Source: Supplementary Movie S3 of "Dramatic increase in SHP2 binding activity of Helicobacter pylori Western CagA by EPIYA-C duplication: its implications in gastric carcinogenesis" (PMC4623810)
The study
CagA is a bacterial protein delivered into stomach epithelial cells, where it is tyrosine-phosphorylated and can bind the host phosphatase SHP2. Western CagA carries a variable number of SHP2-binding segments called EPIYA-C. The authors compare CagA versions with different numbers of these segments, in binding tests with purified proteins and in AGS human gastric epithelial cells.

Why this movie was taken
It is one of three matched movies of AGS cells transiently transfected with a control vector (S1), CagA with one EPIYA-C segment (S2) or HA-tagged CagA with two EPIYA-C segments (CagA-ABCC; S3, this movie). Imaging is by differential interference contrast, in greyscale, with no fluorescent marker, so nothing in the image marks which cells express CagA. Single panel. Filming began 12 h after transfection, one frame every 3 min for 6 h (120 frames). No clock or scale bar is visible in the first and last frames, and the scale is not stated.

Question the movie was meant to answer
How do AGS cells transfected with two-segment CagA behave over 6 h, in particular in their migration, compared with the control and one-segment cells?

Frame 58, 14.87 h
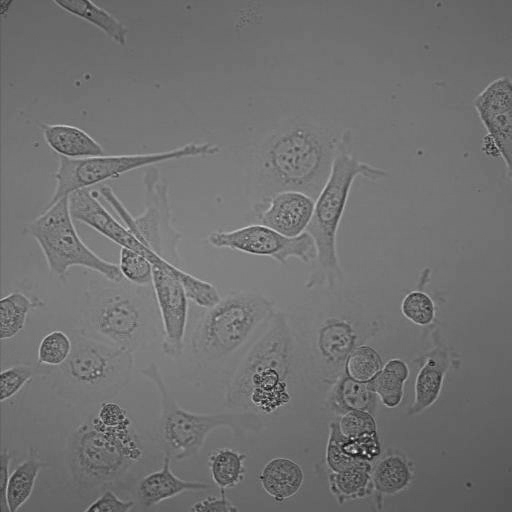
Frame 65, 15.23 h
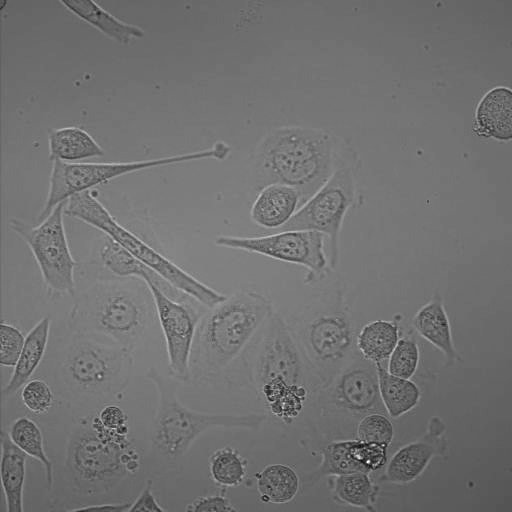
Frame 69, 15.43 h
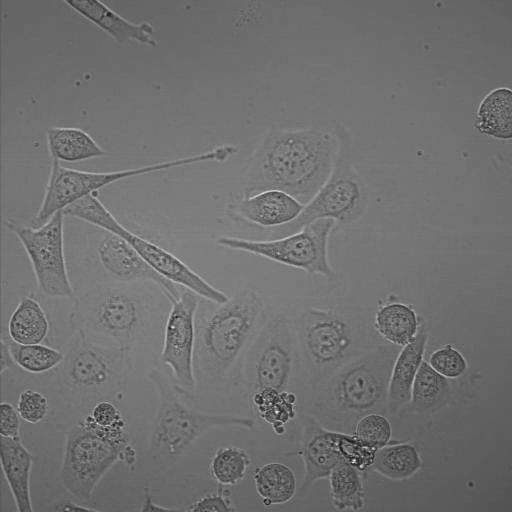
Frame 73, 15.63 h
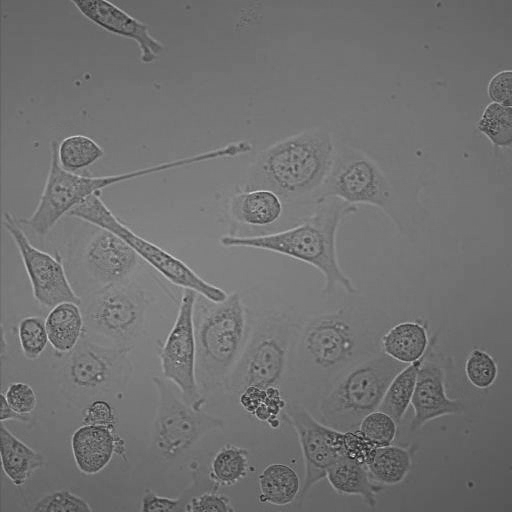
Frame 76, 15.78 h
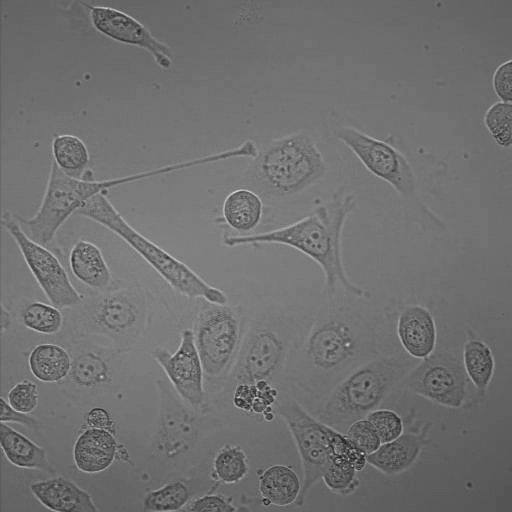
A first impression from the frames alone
A two-fronted cell appears to shed a process that keeps moving without a nucleus. Seen: the process stretches and thins. Its swelling slides inward to about 16.6 h, and its inner end no longer reaches the nucleated parent after about 16.5 h. Swelling and tip then travel outward until about 17.75 h and recoil into a knob after 17.90 h. The parent stays behind. Known: anucleate cytoplasts can crawl, and infected AGS cells can have rear-retraction defects. Inference: failed retraction plus a competing second front pinched off a self-polarised fragment, and the switch from inward to outward transport at about the time of separation suggests that loss of the link let the fragment repolarise. Caution: the strand ends at a dark bead that was in place hours earlier, so the bead may simply be substrate debris acting as an anchor, and a sub-resolution thread to the parent could remain.

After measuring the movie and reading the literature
Thinning cell arm stays tied to its cell
In one cell, a long arm that seemed to break off and crawl away without a nucleus most likely stayed joined by a very thin straight thread, while a bulge on it slid inward and then out again before the tip let go and snapped back.

First, what could not be tested: a greyscale DIC movie cannot show whether cytoplasm passes through a thin thread, and the thread cannot be followed behind the long cell. Everything below concerns one process of one cell.

The first reader proposed that a two-fronted cell lost a process at about 16.5 h, and that the nucleus-free piece then reversed its transport and moved on alone. The movements are real; the separation is not supported.

The parent, just above the long-cell bundle, extends a process toward the upper flat cell and the process thins to a strand. The main swelling slides inward by about 40 px between frames 80 and 90, hovers until about frame 95, then travels outward by about 115 px until frame 118. The tip draws back after touching the flat cell and starts outward at frames 88-90, so it leads the swelling by 15-20 min. It meets the tall cell near frame 112 and recoils in frames 119-120.

A thread joins the swelling to the region of the dark bead in 27 of 27 frames (no matched control for that scan). The bead looks like the end because the long cell lies behind it. On the parent side of the bead the thread reappears on the predicted line in 9 of 13 frames, and in 6 of 7 frames of a free search within half a pixel, with contrast of 8 to 11 grey levels against at most 4.8 in empty areas. Against this, frames 106, 108, 114 and 115 show no clear segment, frame 116 failed the free search, slopes disagree at frames 113 and 118, and frames 94-103 were not tested on that side. The bead lies off the thread, below it and then above it. Small varicosities seem to move outward before the supposed break (by eye). I put continuity until frame 118 at about 80%.

The simplest cause, inferred and untested, is that tip retraction pushed a bulge inward and renewed tip advance drew it out. Neighbours lie against the process during much of the outward run, so they may have helped, though the turn came first.

I saw no matching event in the control or one-segment movie (0 of 2, by eye), which says little about CagA. The paper reports only motility. Unreleased back ends of infected AGS cells and moving swellings with tip retraction in neurites are known. This is a modest variant of known behaviour, so interest is low.

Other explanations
Not mutually exclusive, so the figures do not sum to 1.
1. True anucleate fragment, separated at ~16.5 h and repolarised (about 10%). FOR: distal part advances far from the nucleus; 4 of 13 frames lack a clear parent-side thread. AGAINST: the thread continues past the bead to the parent later; outward varicosities appear earlier (by eye).
2. Membrane joined but cytoplasm sealed, so the outer part works independently (about 25%). FOR: very thin thread; distal advance. AGAINST: nothing tests it.
3. Swelling or tip moved by a neighbour (about 15% as the main cause). FOR: the dividing cell lies against the swelling from about f98 and the tall cell meets the tip from about f112, so both overlap much of the outward run. AGAINST: the tip turned at f88-90 and the swelling at f95-96, before those contacts. The same dividing cell, while flat, had touched the tip at f78-88.
4. Strand is a retraction fibre or debris anchored at the dark bead (about 5%). AGAINST: the thread lies off the bead on both sides in turn and continues past it.
5. Duplicated or spliced frames: excluded, frame differences 3.2-5.1 throughout. Stage drift: not measured, but swelling, tip and thread move relative to one another.

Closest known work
NEAREST OPENED: PMC5741660 (passages): in neurites, actin-wave swellings travel along the process, and the tip retracts to meet them, merges, then advances. Same: moving swelling with transient tip retraction in a thin process. Differs: neurons, waves run base to tip; here an epithelial cancer cell and the swelling first ran inward. What is left as new: one example in an AGS cell of a swelling reversing on a tethered process.
PMC2517590 (passages): review, infected AGS cells fail to release their back ends, citing Bourzac 2007, which my search did not find. Same: AGS, long unretracted end. Differs: infection; no swelling reversal.
PMC2645504 (passages): competing leading edges tear cells apart. Differs: real separation.
PMC7018976 (passages): beads on membrane nanotubes, a mechanical model.
PMC4848558 (passages): Rho and tail retraction in monocytes; general relevance only.
PMC6168249 (not opened, search text only): actin blobs moving both ways in dendrites.
PMC12341899 (not opened, search text only): enucleated cells move; relevant only if separation had happened.

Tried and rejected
Automatic tip finder fails at f78-80 and after f110. Whole-frame phase correlation gave an apparent 13 px shift driven by moving cells. Of six specks tracked, one (77,87) was lost after f80 and one (484,470) at f12; the still ones may be camera dust, so they do not measure stage drift. Thread-parent correlation 0.987 not used as proof. Parent-side test unclear at f106, 108, 114, 115, and the free search failed at f116. Another process with a swelling was seen in the same movie (f94-120) but it lies against a cell body and its link could not be settled. Comparison with S1 and S2 was visual only.

